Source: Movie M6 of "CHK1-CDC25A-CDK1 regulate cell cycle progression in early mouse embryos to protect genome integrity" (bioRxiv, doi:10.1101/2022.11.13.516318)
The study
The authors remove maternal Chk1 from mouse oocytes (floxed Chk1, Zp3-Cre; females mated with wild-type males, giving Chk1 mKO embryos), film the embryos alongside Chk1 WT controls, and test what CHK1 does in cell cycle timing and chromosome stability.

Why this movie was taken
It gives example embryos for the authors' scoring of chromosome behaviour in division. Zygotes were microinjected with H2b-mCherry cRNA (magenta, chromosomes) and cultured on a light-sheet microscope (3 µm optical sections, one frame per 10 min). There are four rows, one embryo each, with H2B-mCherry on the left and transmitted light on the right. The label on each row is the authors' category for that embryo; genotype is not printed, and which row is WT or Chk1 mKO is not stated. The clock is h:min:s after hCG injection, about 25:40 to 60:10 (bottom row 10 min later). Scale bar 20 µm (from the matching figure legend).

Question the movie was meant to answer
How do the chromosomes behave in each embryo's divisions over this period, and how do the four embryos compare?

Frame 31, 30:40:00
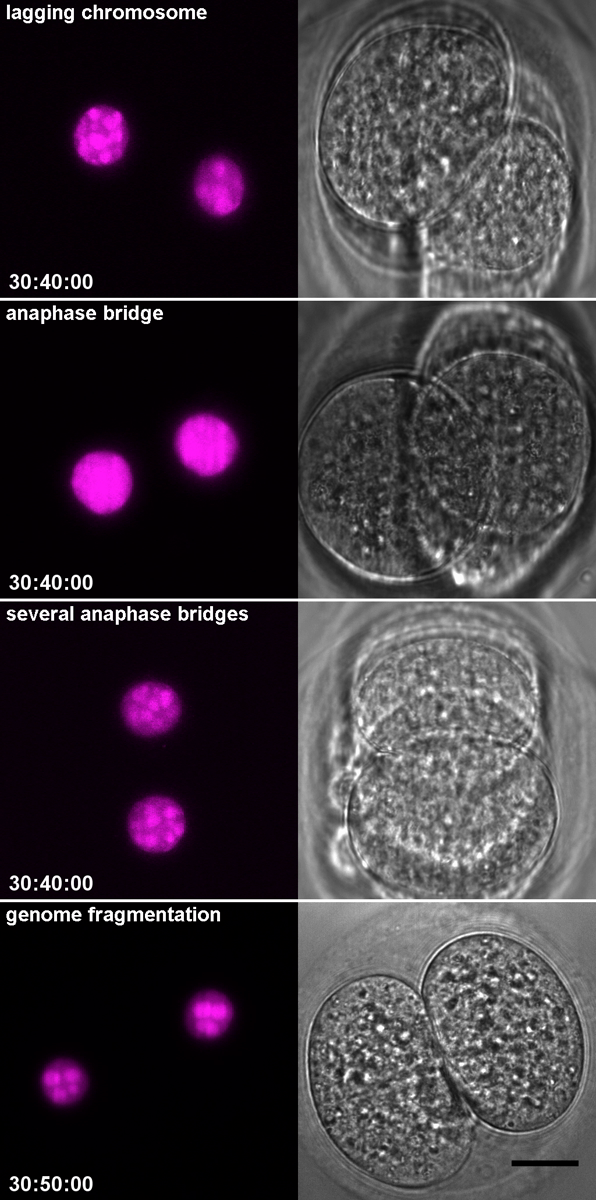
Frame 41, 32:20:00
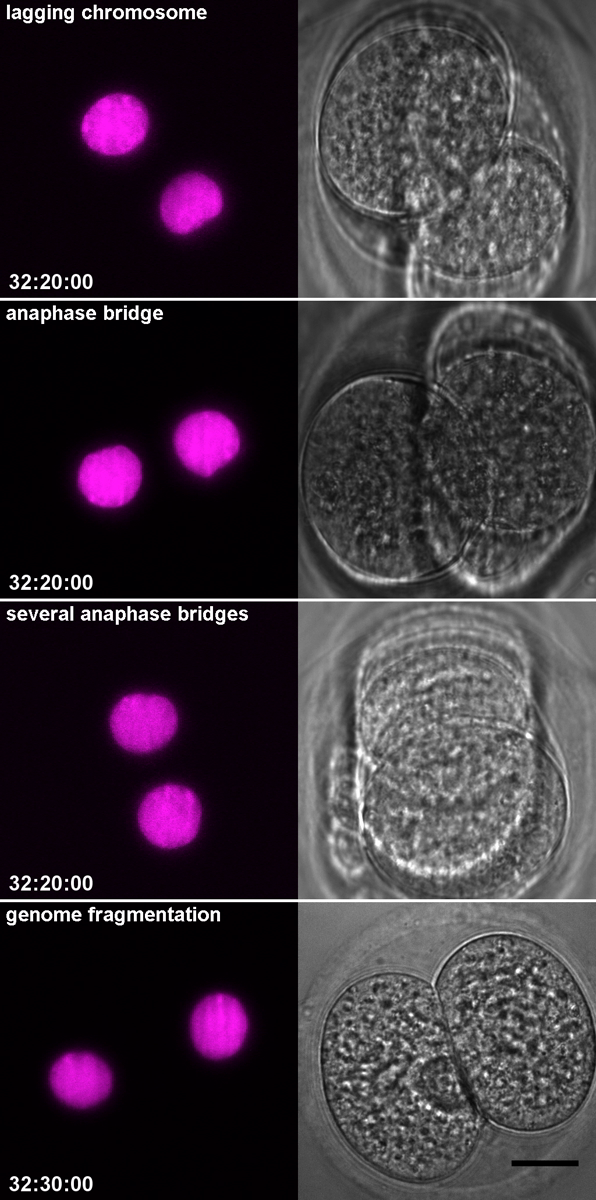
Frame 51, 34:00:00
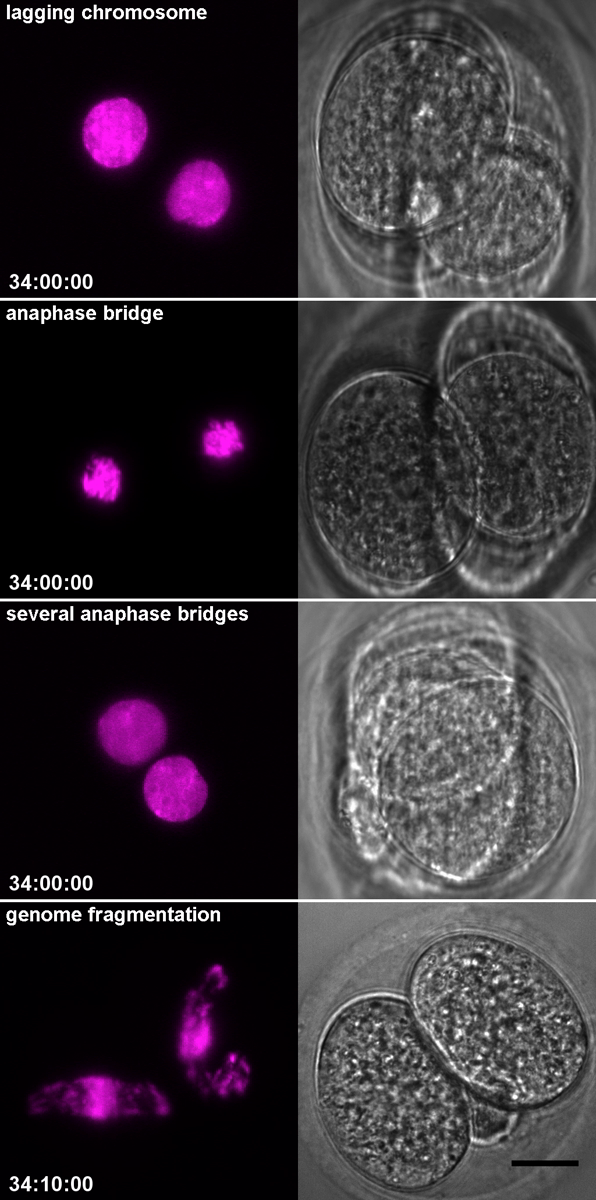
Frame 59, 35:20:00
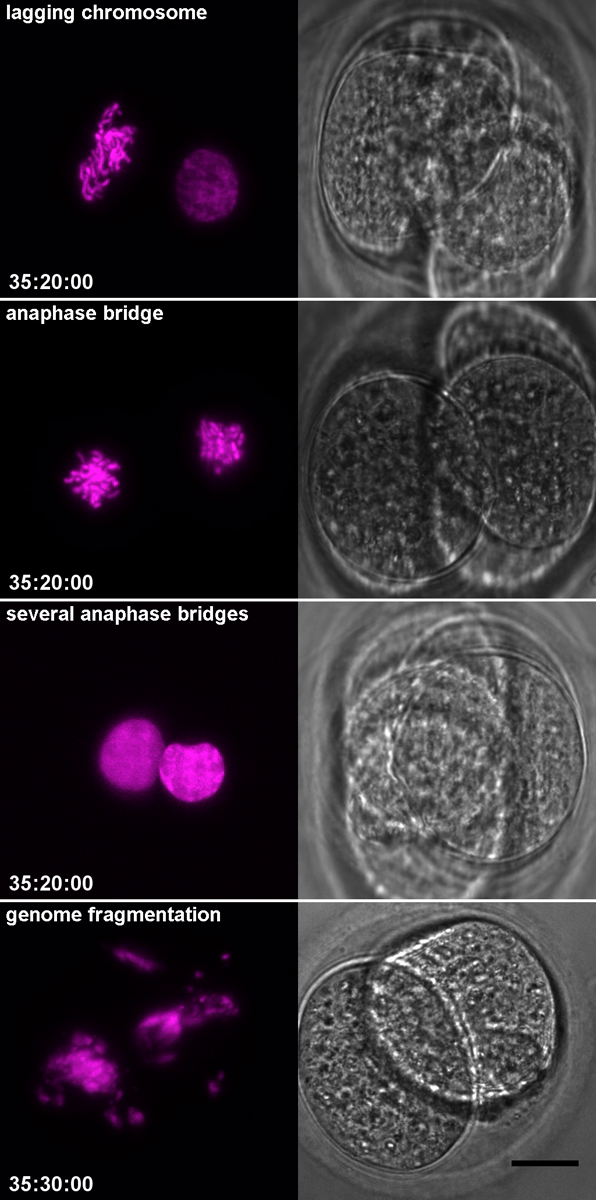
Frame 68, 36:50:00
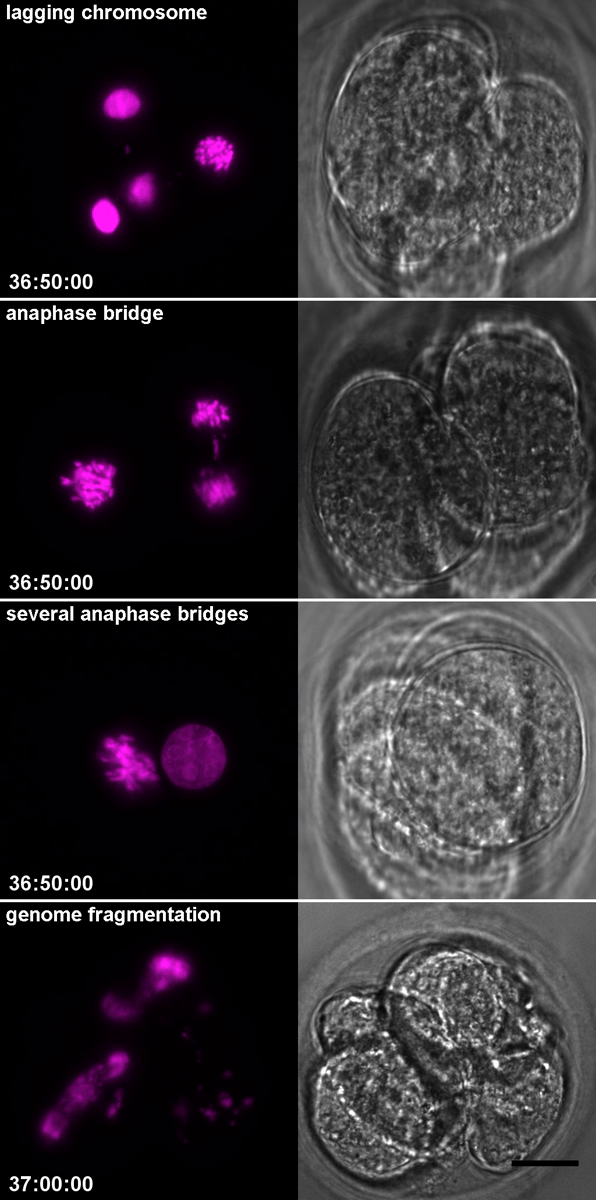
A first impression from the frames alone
The nuclear mass is drawn out as a smooth rod before any chromosomes resolve. At 33:40 both chromatin masses are smooth and elongated, one cigar-shaped and later about 43 µm long. Only afterwards do threads and clumps appear, and condensed arms are never seen. Premature mitosis in S phase is known to give pulverised chromatin, but here the whole mass deforms as one body first. Microtubules may be pulling on decondensed chromatin as a cohesive gel, or stretching an envelope that is only partly open. That would mean CDK1 reorganised the cytoskeleton before condensin acted.

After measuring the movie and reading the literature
Unresolved chromatin pulled into rods after premature division entry
In one two-cell mouse embryo that entered division early, both nuclei shrank abruptly and were then drawn out along one axis to more than 40 micrometres without separate chromosomes being seen, which none of eight measured nuclei from four other embryos did.

Before a cell divides, its DNA normally folds into separate chromosomes, the nuclear envelope opens, and a spindle takes hold. In the 'genome fragmentation' embryo this order looks disturbed. The rods are real in 2 of 2 nuclei, but this is one embryo, and the forces behind them were not imaged.

Each nucleus first contracts. The right one drops from 392 to 221 µm2 in 10 min (33:20 to 33:30), the left from 318 to 248 µm2 one frame later. The right/left H2B ratio stays at 1.09-1.11 although the display is rescaled frame by frame. Comparison nuclei also contract at mitotic entry, so I read this as envelope breakdown. Each mass is then drawn out along one axis: the right to 31.8, 43.7 and 47.6 µm, the left to 28.5, 37.8 and 41.4 µm. The smooth rod lasts about one frame; threads appear while it lengthens, and a bright core remains between two thready flanks. At 33:40 the left nucleus was compact, not yet a rod.

Separate chromosomes are not seen, yet the same embryo showed sharp arms in its first mitosis. None of eight comparison nuclei in four embryos reached 31 µm. Seven stayed below 25 µm; the eighth, in row 1, reached 30.4 µm with resolved chromosomes and recoiled. Against a clean distinction, texture in M5's contracted nuclei overlaps this embryo's, and the left nucleus was slightly elongated beforehand. WEE/MYT-inhibited M1, also a premature entry, forms no rod.

The simplest account is premature mitosis with a spindle pulling on chromatin not yet individualised. The embryo had about 3.5 h between anaphase and entry, against over 5 h in rows 1 and 2; paper medians put this near the end of S phase. Condensin-depleted human cells leave a similar central mass while kinetochores move poleward, and premature mitosis separates centromeres from chromatin. Worm condensation depends on replication. A partly open, stretched envelope remains possible. That CDK1 acted on the cytoskeleton before condensin is speculation.

The paper names and counts genome fragmentation (1 of 13 embryos, Fig. S5C); I found no description of the rod or its timing. Fig. S5F seems to show a different embryo with similar core-and-loop chromatin at 34:30, a hint of a repeat but without the rod stage. The finding is a vivid single-embryo case of a known failure, with a useful order of events: contract, stretch, break up.

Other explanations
(a) Stretching of a still-closed or partly open envelope: about 18%. For: smooth outline at 33:40, rounded tip at 33:50, left nucleus elongated beforehand. Against: abrupt contraction first; scalloped, thready ends within 10-20 min. Not excluded without an envelope marker.
(b) Anaphase-like pulling of condensed but unresolved sisters: about 8%. For: the paper files Fig. S5F 34:30 under 'anaphase'. Against: only 10-20 min after contraction, no plate, no arms.
(c) Damage, lysis or phototoxicity: about 5%. Against: normal membranes and cytoplasm in transmitted light, later cleavage, both sisters do the same 10 min apart.
(d) Image artefact (scaling, defocus, motion in the z-stack): about 4%. Against: constant intensity ratio, two cells with different axes, sharp chromosomes earlier in the same embryo, persistence over several frames.

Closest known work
Nearest: PMC9433320 (opened, passages): condensin-depleted HeLa cells form an unstructured chromatin mass at the spindle centre while kinetochores detach poleward. Same: unresolved core with material displaced outward. Differs: condensin removed deliberately, microtubules and centromeres imaged, no whole-nucleus rod in the passages read. Left as new: the contract-stretch-break-up order in one mouse two-cell embryo.
PMC5650293 (opened, passages): Wee1 inhibition, and earlier mitosis with unreplicated genome, separates centromere/kinetochore proteins from the chromatin mass. Differs: HeLa, no stretching described there.
PMC4521082 (opened, passages): C. elegans prophase condensation needs replication; unreplicated chromatin partly condenses at metaphase and ends in bridges.
PMC6756125 (opened, passages): CDK1-AF mice show condensation and lamina disassembly in S phase, fragmentation and embryonic lethality; no live stretching in passages read.
PMC7574881 (CHK1 in first cleavage of mouse embryos): abstract opening only, not opened.

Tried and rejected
First geometry run included printed labels and gave false 76 µm lengths; redone with text cropped. Loss of soluble H2B at breakdown: not detected by sister ratio. Blur: rejected by the same embryo's first mitosis. Texture as a sole criterion: rejected because M5 overlaps row 4. A blurred rod in a later row 4 division at 46:20-46:40 is too unclear to count. Row 3 before frame 71 merges two touching nuclei and was ignored.

